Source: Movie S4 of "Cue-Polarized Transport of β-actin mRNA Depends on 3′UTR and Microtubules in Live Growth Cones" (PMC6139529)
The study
The authors put fluorescent, in vitro-made β-actin mRNA into Xenopus laevis embryonic eye primordia by electroporation, culture the eyes, and film the mRNA in retinal ganglion cell axons and growth cones. They test how the guidance cue Netrin-1 affects mRNA trafficking and whether the mRNA's 3′UTR matters.

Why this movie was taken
It belongs to the global (bath-applied, not gradient) Netrin-1 experiments. Left panel: basal condition. Right panel: Netrin-1. Both appear to show the same growth cone, but the paper does not state this. Magenta: Cy3-labelled β-actin mRNA with full-length 3′UTR, seen as granules. Grey: transmitted-light image of the axon and growth cone. White arrowheads, where present, are the authors' annotations. Spinning-disc confocal. Each panel has its own clock from 0: left ends at about 1 min 56 s, right at about 2 min 32 s; over 61 frames, roughly 1.9 and 2.5 s per frame. Whether right-panel zero is the moment of Netrin-1 addition is not stated. Scale bars 11 µm.

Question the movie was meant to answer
Does bath-applied Netrin-1 affect where β-actin mRNA granules are found within the growth cone, and how they move, compared with the basal condition?

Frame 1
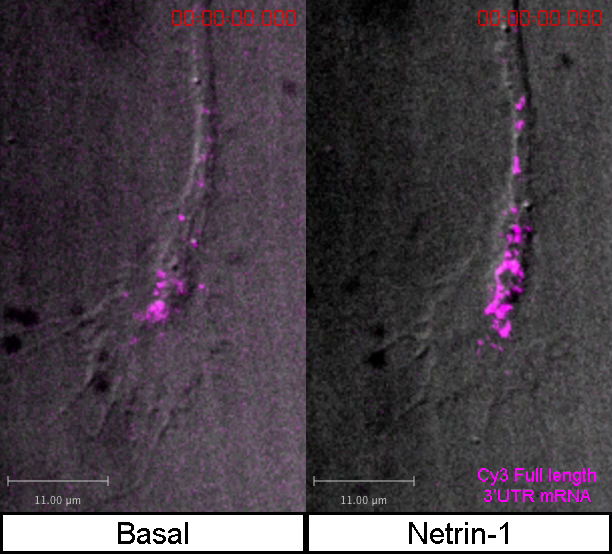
This is the tip of a Xenopus retinal ganglion cell axon: a thin shaft opening into a growth cone. Microtubules and organelles normally fill the growth cone's central domain, while actin drives the flat peripheral veil and filopodia that explore the surroundings. In other work, proteins such as Vg1RBP bind the β-actin 3′UTR and package the mRNA into granules, which motors carry along microtubules. Netrin-1, acting through DCC, triggers local β-actin synthesis that helps the growth cone steer. The experiment asks whether bath-applied Netrin-1 also changes where the granules sit and how they move.

In the basal state, the growth cone is spread, with several long processes ahead of it. Cy3-mRNA forms a compact central cluster with a few single granules strung along the axon, presumably in transit, and almost none in the periphery. In the Netrin-1 panel, mRNA already fills an elongated column from the axon neck through the central domain, curving around a granule-free space, probably an organelle or vacuole. Larger clumps occupy the shaft, and only a few small granules lie beyond the column's leading end.

More mRNA may have accumulated, but the weaker haze in this panel suggests different display contrast, so brightness is not directly comparable. One frame cannot show movement.

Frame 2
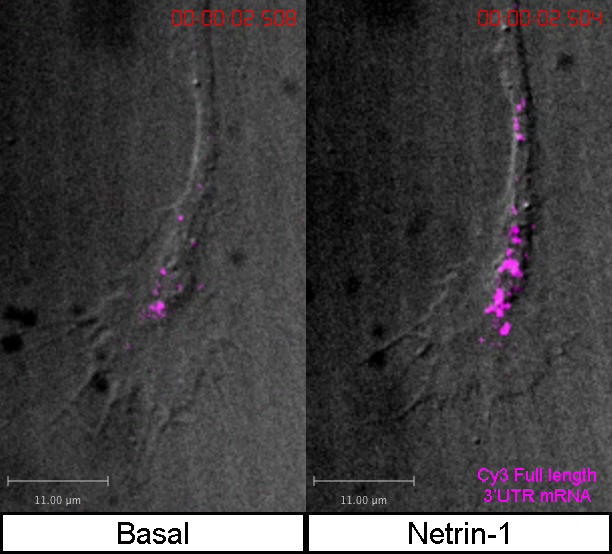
Within 2.5 s, the axon shaft in the Netrin-1 panel rearranges its mRNA cargo, while the basal growth cone mostly holds its granules in place. In the Netrin-1 shaft, the clump nearest the growth cone is gone and another has appeared about 3 µm closer to the cell body. If these are one clump, it moved retrogradely at about 1.2 µm/s, a speed typical of dynein on microtubules, but forward movement of a neighbouring clump or a change in focus could also explain it. In the central domain, the column looks more broken into clumps and the rim of the ring fades on one side, but the haze falls in this panel too, so much of that loss is probably display. The granule-free gap itself keeps its place, which still fits an organelle or vacuole.

In the basal neck, two granules stay put, probably tethered or paused, and the main cluster keeps its place. Its haze and granule signal fell together, more likely an imaging change than mRNA loss, so the haze mismatch I noted was a first-frame effect. Both peripheries remain nearly granule-free.

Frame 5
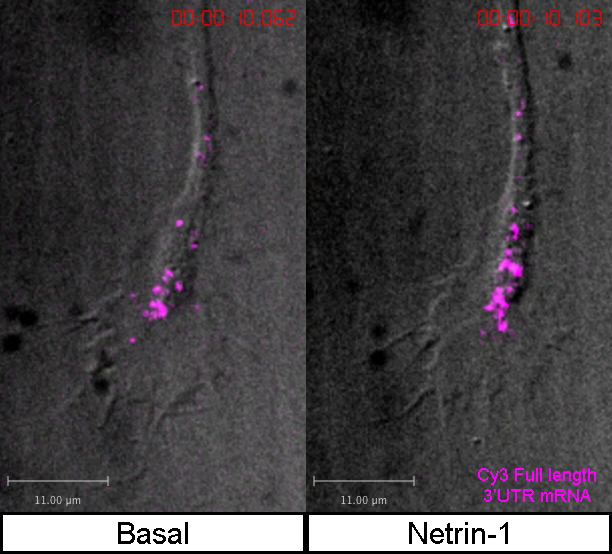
Dynein-driven transport now best explains the movement in the Netrin-1 shaft. One mRNA clump separates from the group there and runs steadily toward the cell body, covering about 6 µm in 5 s before nearing the edge of the view. Its speed, about 1.1–1.2 µm/s, matches my earlier estimate and supports the retrograde reading. Its neighbours are left behind as smaller, slower granules, so adjacent cargoes in the same shaft are probably engaging motors differently. A single run cannot show that Netrin-1 caused it.

The central column keeps its overall position while its clumps shift slightly, as if most of this mRNA is held in the central domain.

The basal growth cone meanwhile sends mRNA outward: a small granule beside the cluster advances about 2.4 µm toward the periphery in 7.5 s (0.3 µm/s), consistent with slow or interrupted kinesin transport. The two neck granules and the isolated granule ahead of the cluster stay almost in place, which fits tethering or pausing. More granules become visible in the basal shaft, but the background brightens too, so at least part of that gain is probably imaging rather than new mRNA arriving.

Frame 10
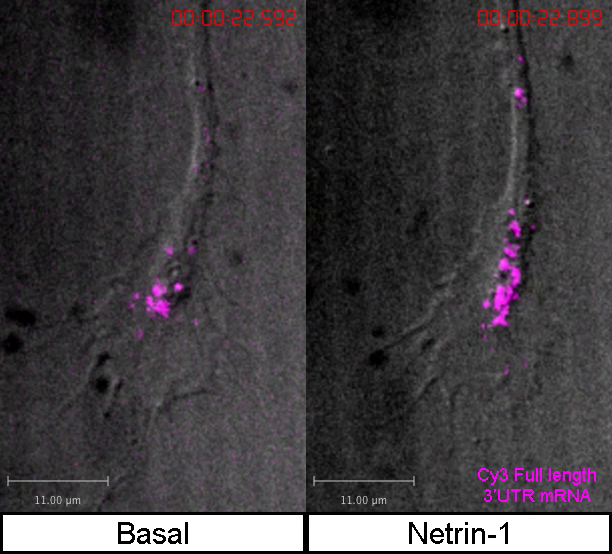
A second mRNA cargo in the Netrin-1 shaft now travels toward the cell body, but more slowly than the first. The lagging granule pauses, then closes about 3–4 µm on its neighbour in roughly 7 s (about 0.5 µm/s). The two meet and move on together by about another 1 µm. Dynein runs broken by pauses would explain this, and the meeting may be mere overlap rather than fusion.

The central column holds its place, still outlining the granule-free gap. In the Netrin-1 periphery, one granule probably moves about 2.2 µm outward between 0:12 and 0:17 (0.4 µm/s), then falls back about 1.2 µm. Another stays about 5 µm ahead of the column. The periphery can therefore move mRNA both ways, though its exit from the column was not seen.

In the basal neck, one granule long at rest probably runs about 3 µm toward the central cluster, fitting kinesin-driven delivery and a pause rather than permanent tethering. Its companion barely moves, and the cluster's trailing granules draw in. The granule that had been moving outward beside the cluster goes another 0.9 µm by 0:12, pauses, then steps out again by 0:22. Basal shaft granules look fainter, but rising haze makes loss uncertain.

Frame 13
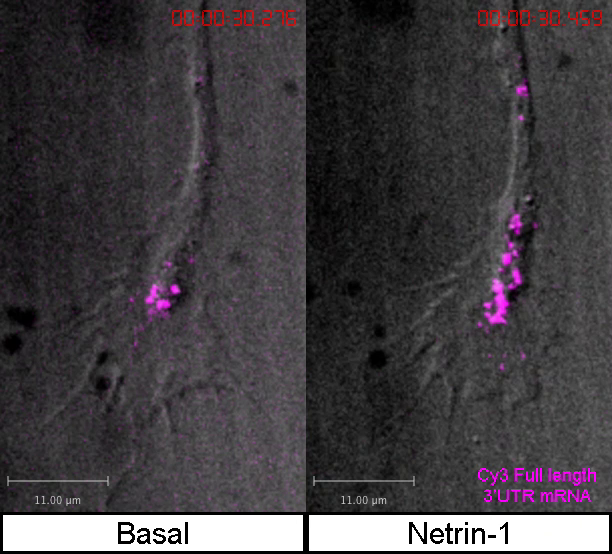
Bidirectional transport now shows in the Netrin-1 shaft, where the two cargoes that met part again. The larger clump stops about 1 µm beyond where they joined, while a small granule falls behind and drifts about 1.5 µm toward the growth cone over the last 5 s (about 0.3 µm/s). This favours temporary overlap over fusion, though the clump could have shed the granule. A switch from dynein to kinesin would explain its reversal.

The central column's leading end holds its place, while its rearmost granule draws in about 1 µm and joins its neighbour. Two small peripheral granules persist about 4–5 µm ahead, now with one or two fainter ones beside them. Both are edging back toward the column: the one that had moved outward retreats about 1 µm in 7.5 s (roughly 8 µm/min) and the other about half as far. Some mRNA therefore does stay in the periphery, but it is not fixed there.

In the basal neck, both granules edge about 1 µm toward the cluster, the left one mostly in the last 2.5 s, consistent with intermittent forward transport. A faint granule beside the cluster also creeps almost 1 µm outward. So far, forward movement occurs without Netrin-1 too.

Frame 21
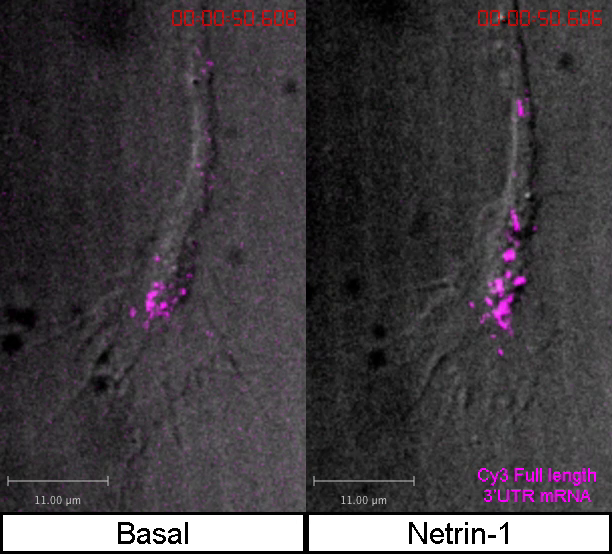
The Netrin-1 growth cone draws its peripheral mRNA back toward the central column. Three granules ahead of the column move inward together: one by about 2.5 µm in 18 s (8–9 µm/min), reaching the column by about 0:50, and the others by 2.2 µm and 1.7 µm in 20 s (5–7 µm/min). That is far slower than the motor runs in the shaft and close to retrograde actin flow reported in growth cones, so this mRNA may be coupled to actin; slow motor transport could also explain it. At the column's flank, one granule probably leaves near 40 s and moves about 1 µm outward, so exchange runs both ways while the column itself loosens.

In the Netrin-1 shaft, the clump advances about 1 µm, separates into several granules strung toward the growth cone, then regroups nearer the cell body, so it was probably several cargoes reversing independently.

The basal right neck granule nears the cluster by almost 2 µm. The granule that had been creeping outward beside the cluster probably steps another 2.2 µm into the periphery by 0:38 and then edges back about 0.6 µm by 0:50. Neither entry nor inward drift is therefore unique to Netrin-1.

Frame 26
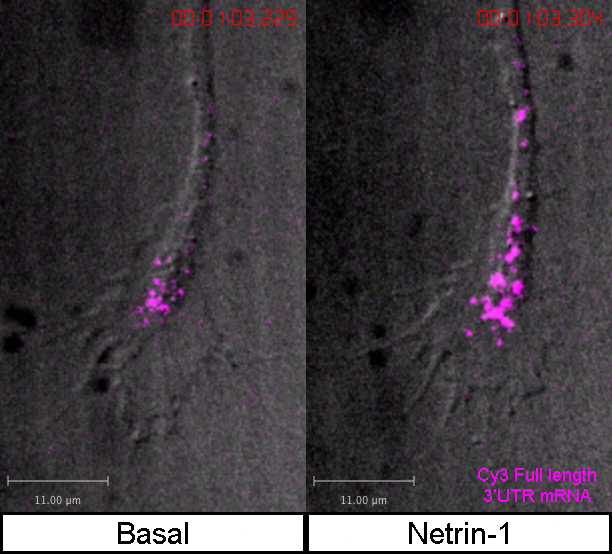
Granules in the Netrin-1 shaft now deliver mRNA toward the growth cone in short, fast runs with pauses. A faint granule advances about 2.3 µm in 2.5 s (about 0.9 µm/s), then rests at the neck for 10 s. Another probably splits from the shaft clump, runs about 3.4 µm forward, pauses for 5 s and slips back about 1 µm. Kinesin runs interrupted by pausing or dynein would explain this.

At the column's flank, a faint granule probably moves about 1.8 µm outward within 5 s, then stays, a further sign that mRNA leaves the column sideways. Ahead of the column, the farthest granule keeps drifting back at about 5 µm/min, which strengthens the case for actin coupling without excluding slow motor transport. The clumps swell abruptly at 1:03, but the haze jumps in the same frame, so this is a display change rather than more mRNA.

The basal cluster and left neck granule hold position. Its peripheral granule keeps drifting toward the cluster, by about 1.6 µm in 12.5 s (7–8 µm/min). The same inward drift thus occurs without Netrin-1, as expected if it reflects a standing actin flow rather than a response to the cue.

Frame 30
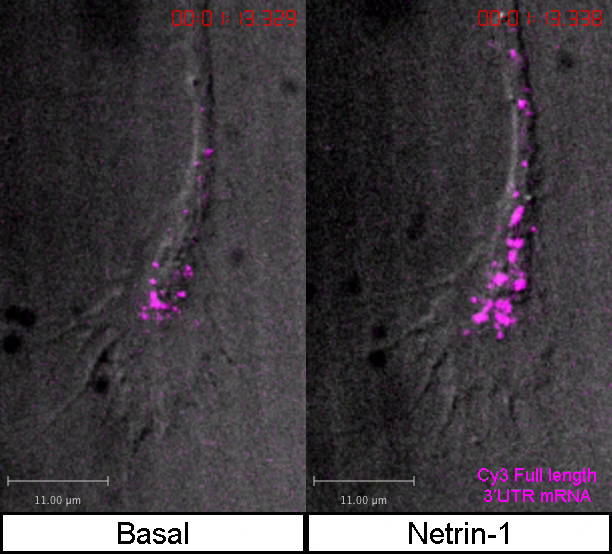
The Netrin-1 growth cone keeps its mRNA centrally anchored while the shaft moves individual cargoes both ways. One shaft granule runs about 3 µm toward the growth cone in 5 s, fastest at first (roughly 0.8 µm/s), then slips back almost 1 µm. The clump behind it creeps about 1.3 µm toward the cell body (about 0.2 µm/s), while the neck granule stays parked. Kinesin and dynein probably alternate on each cargo independently, with tethers holding some still.

The column's leading mass splits into two groups and stays divided, so it was a loose assembly of granules. The flank granule holds its position, and the farthest granule drifts back another 0.7 µm, still near 4–5 µm/min, as actin coupling would predict.

In the basal shaft, a granule advances about 1.5 µm in 5 s, then stops. The peripheral granule that had been drifting inward now lies beside the cluster, about 2 µm from it, and nearly halts. Its slowing near the central domain would fit actin flow weakening there, or capture by another structure, and completes an excursion out and back without Netrin-1.

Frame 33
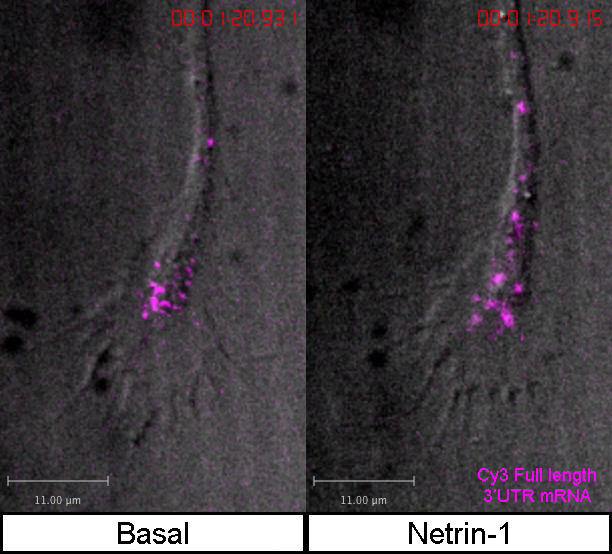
Retrograde transport dominates the Netrin-1 neck in this interval. The elongated mRNA clump at the top of the central column shortens as a granule separates from it, draws level with the parked neck granule 2.5 s later, and probably continues past it. This covers about 2.5 µm in 5 s (0.5 µm/s), fitting a steady dynein run, although forward movement of a fading shaft granule could also explain the last step. A clump just ahead moves back more slowly, about 1.4 µm over the same 5 s, so material leaves the column as well as entering it.

At the column's leading edge, a small granule appears about 2 µm ahead by 1:18 and persists, probably mRNA entering the periphery, though its route was not seen. The whole column dims suddenly at 1:20 together with the cell-free haze, so a brief drop in illumination is likelier than mRNA loss.

The basal cluster and left neck granule stay anchored, while one shaft granule slips back about 1 µm, so rearward movement also occurs without Netrin-1.

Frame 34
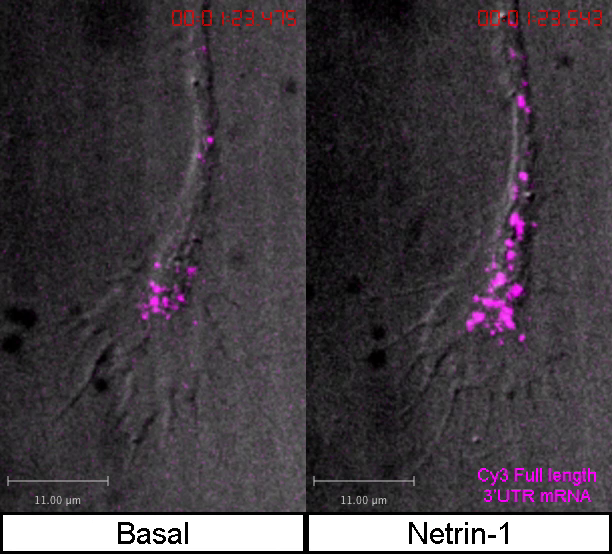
The Netrin-1 growth cone has kept its central mRNA store. The column regains its signal within one frame, with its main clumps and small leading granules almost exactly where they were. The cell-free haze recovers with it and the cell outline was equally sharp throughout, so a brief drop in illumination, rather than granule disassembly or mRNA loss, best explains the dimming at 1:20. The flank granule and the parked neck granule also stay put, which fits tethering or paused motors.

The granule that probably ran past the parked one now rests about 1.6 µm to its cell-body side, moving less than 0.3 µm in 2.5 s. If its identity is right, the dynein run has given way to a pause. Farther along the shaft, the clump shifts about 0.7 µm toward the cell body, with a small granule now resolved on its growth-cone side, perhaps a cargo lagging behind.

The basal cluster, its neck granules and the two shaft granules hold position, and a faint granule becomes visible farther up the shaft, by a route not seen.

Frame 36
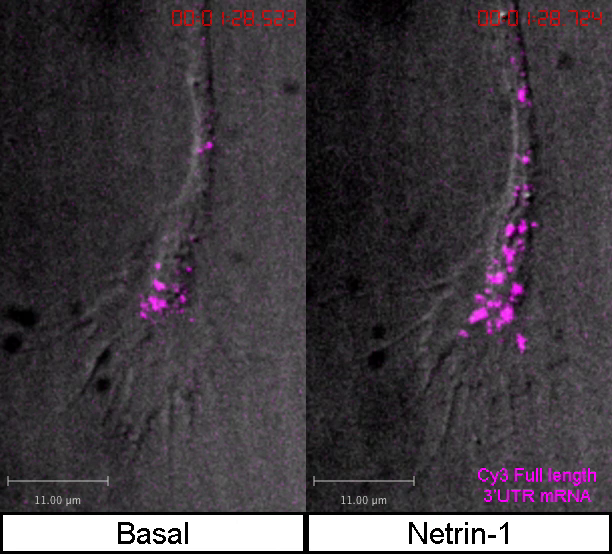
The Netrin-1 growth cone now appears to send mRNA out of the central column at two places on its leading edge. At 1:26 the right-hand mass extends a tongue toward the small granule just ahead. By 1:28 the tongue is gone and that granule has become a larger, elongated clump, suggesting transfer over about 1.5–2 µm in 2.5 s (0.6–0.8 µm/s). On the left, a granule separates from its clump and sits about 1 µm farther out. Motors on microtubules entering the periphery could carry both, but local loosening or a focus shift could also explain the change.

In the neck, the granule resting beyond the parked one moves on about 1.4 µm toward the cell body in 2.6 s, then nearly stops, as expected of dynein runs broken by pauses. The parked granule itself stays where it was, so tethering still fits it, and another granule comes to lie level with it. Behind the leading edge, the column's top clump splits in two while the flank granule stays put.

In the basal shaft, two granules each shift about 0.6 µm and converge, while the cluster keeps its place and sends no comparable clump forward.

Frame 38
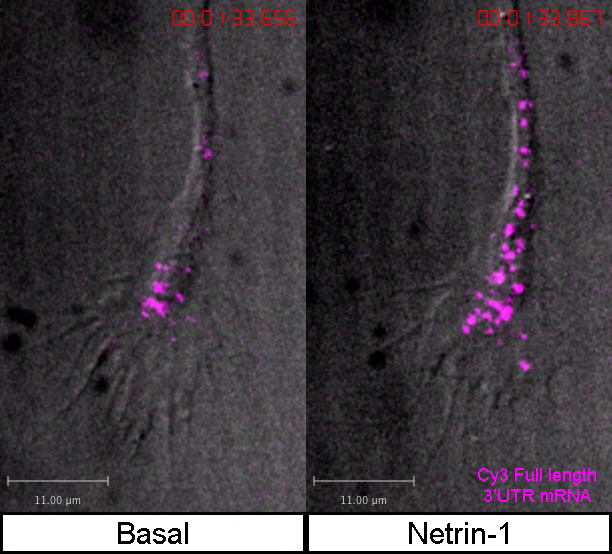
The Netrin-1 growth cone now carries mRNA farther into the periphery. The clump that formed ahead of the column's leading edge separates: a small granule stays behind, while a larger one moves about 2.7 µm outward in 2.5 s (roughly 1.1 µm/s), then stops. This step runs against retrograde actin flow and resembles a motor run, favouring kinesin on a microtubule entering the periphery over the loosening or focus shift I considered. On the other side of the leading edge, the detached granule and its clump close the gap again, so that separation was not lasting export.

In the Netrin-1 shaft, the far clump sheds a granule that advances about 2 µm in 5 s, while a neck granule probably moves back about 3 µm. A clump at the top of the column also retreats about 1.6 µm, so opposing motor runs coexist.

In the basal growth cone, the shaft pair shifts about 1 µm forward and the cluster stays anchored. A faint spot appears ahead of it in one frame only, so it may be noise.

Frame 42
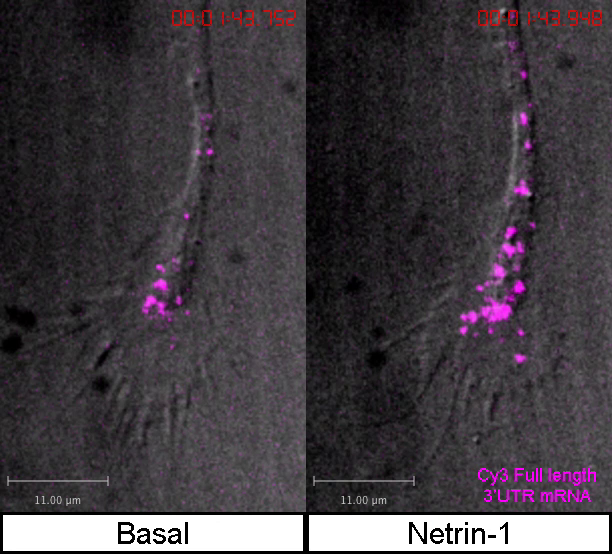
The Netrin-1 growth cone now holds its exported mRNA in the periphery while slowly drawing it inward. The clump that ran outward makes no further fast advance. It creeps back about 1 µm in 10 s (5–6 µm/min), near the earlier peripheral drift rate, so motor-driven entry followed by coupling to actin flow is a plausible sequence. The column's leading clumps gather into a compact mass and send out nothing comparable.

At the Netrin-1 neck, cargoes converge from both sides. A clump retreats about 2.5 µm over the interval, leaving a gap above the column, while a shaft granule probably runs 2–3 µm forward to meet it. Opposing motors and a shared pause site could explain this.

In the basal growth cone, a granule probably leaves the cluster's rear and travels about 4 µm toward the cell body in 5 s (0.8–0.9 µm/s), then stops, so fast retrograde runs do not require Netrin-1. A faint spot is visible again ahead of the cluster, making noise a less likely explanation.

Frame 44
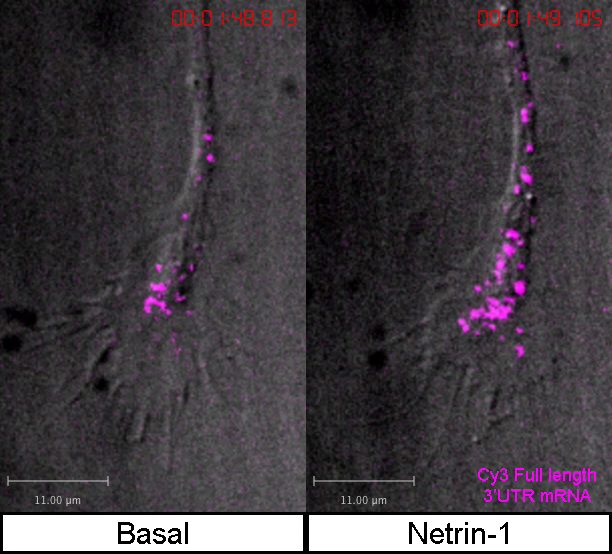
The basal axon now shows a wave of forward mRNA delivery. One shaft granule advances about 2 µm toward the growth cone at a steady 0.4 µm/s, its neighbour creeps about 0.6 µm the same way, and a third probably runs almost 3 µm in the last 2.5 s. Independent kinesin-driven cargoes would explain these differing speeds, and Netrin-1 is not needed for them. The neck granule stays parked, and faint spots persist ahead of the cluster, making real peripheral mRNA more likely.

At the Netrin-1 neck, the converged clump separates: its larger part moves about 1.3 µm toward the cell body while a small granule stays behind, so the meeting was temporary. The peripheral clump draws inward another 0.8 µm, nearer 9 µm/min, but the granule between it and the column barely follows. Uniform actin flow therefore does not fully explain the drift; uneven coupling or slow dynein transport could. The column's leading mass loosens into smaller granules without clear export.

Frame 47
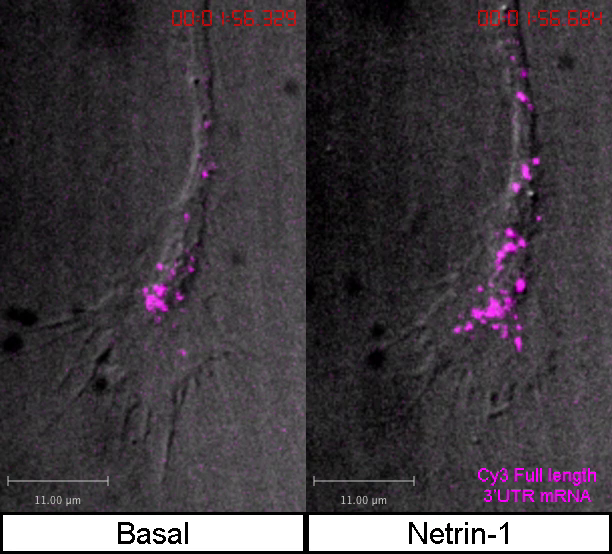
The basal growth cone ends its record with mRNA in the periphery: the faint granule already lying ahead of the central cluster probably steps about 1.1 µm outward between 1:51 and 1:53 (0.4 µm/s), becoming distinct about 5 µm ahead, and holds there at 1:56. Its persistence rules out noise for these later spots, and a slow motor step would explain the move. The cluster stays anchored and tightens slightly. In the basal shaft, one granule drifts about 1.5 µm toward the cell body (0.2 µm/s), while another probably runs about 1.6 µm forward in 2.5 s, so bidirectional transport does not need Netrin-1.

In the Netrin-1 shaft, a clump accelerates slightly as it moves about 2 µm back, while a neighbour advances about 1.5 µm and then lies beside a nearly stationary clump. Independent dynein- and kinesin-driven movement fits best. At the column's leading edge, one clump splits and its outer granule sits almost 1 µm farther out, but this could be local loosening. The peripheral clump draws inward another 0.8 µm, part of which may be growth cone movement, since a mark on the axon also shifts slightly.

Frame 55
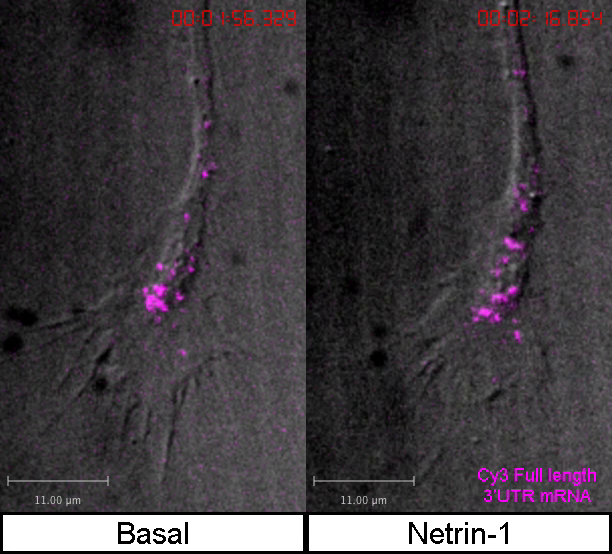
The Netrin-1 growth cone sends a second granule far into the periphery. At the column's leading edge, a clump leaves one granule behind by 2:06 while a fainter one probably travels about 5 µm outward in 10 s, fastest near 2:11 (about 0.9 µm/s), and then stops by 2:14. This again resembles a motor run on a microtubule entering the periphery, although the granule is faint and its link across the fastest step is inferred. The earlier peripheral clump holds for most of the interval and retreats less than 1 µm, mainly late, which argues against steady coupling to actin flow. The leading mass stays central, and its left-hand outlying granule draws in about 1 µm.

The neck meanwhile delivers mRNA toward the growth cone: a clump advances about 4 µm in 20 s (0.2 µm/s) past a mark on the axon that stays put, so this is cargo movement. It meets a stationary granule along the way. Kinesin slowed by pauses or opposing dynein would explain this pace. In the shaft, a granule that sat still until 2:09 probably advances about 1.7 µm.

All granules dim together at 2:16, as at 1:20, along with the cell-free haze, so an illumination drop is likelier than mRNA loss. The basal record has ended and offers no further comparison.

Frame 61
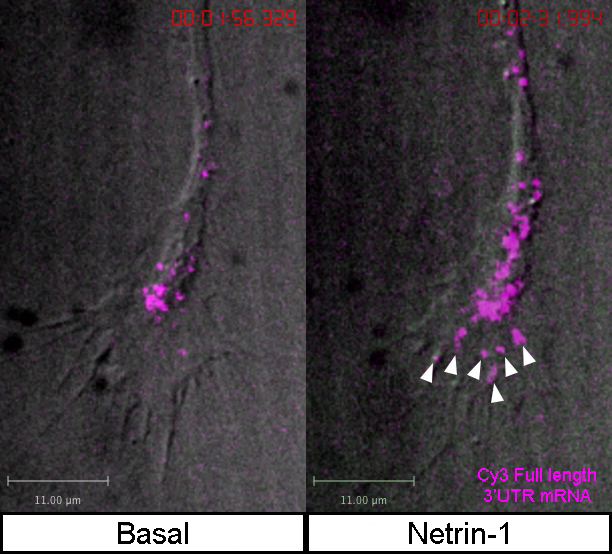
The Netrin-1 growth cone now shows its most extensive peripheral mRNA, with arrowheads marking several granules ahead of the central mass. The granule that ran outward earlier persists, drifting inward only about 0.6 µm. Behind it, a faint granule near the leading edge probably moves about 1.8 µm outward between 2:19 and 2:24 (0.4 µm/s) and spreads into several small ones. A leftward granule moves about 1.5 µm outward in 7.5 s (0.2 µm/s), and another sits beside a filopodium, by an unseen route. Most of these are detectable by 2:24, before the display changes at 2:27, so they are not merely revealed by it. Export by motors is plausible. The central mass's swelling coincides with that display change, so it need not be accumulation.

Supply continues behind: a shaft granule advances steadily about 4 µm in 12.5 s (0.3 µm/s), and the neck clump gains another 2 µm, nearing the column, consistent with kinesin.

The basal record ended with fewer peripheral granules. This fits Netrin-1 promoting peripheral localisation, where β-actin could be made locally, but one growth cone and an earlier basal endpoint cannot prove it.

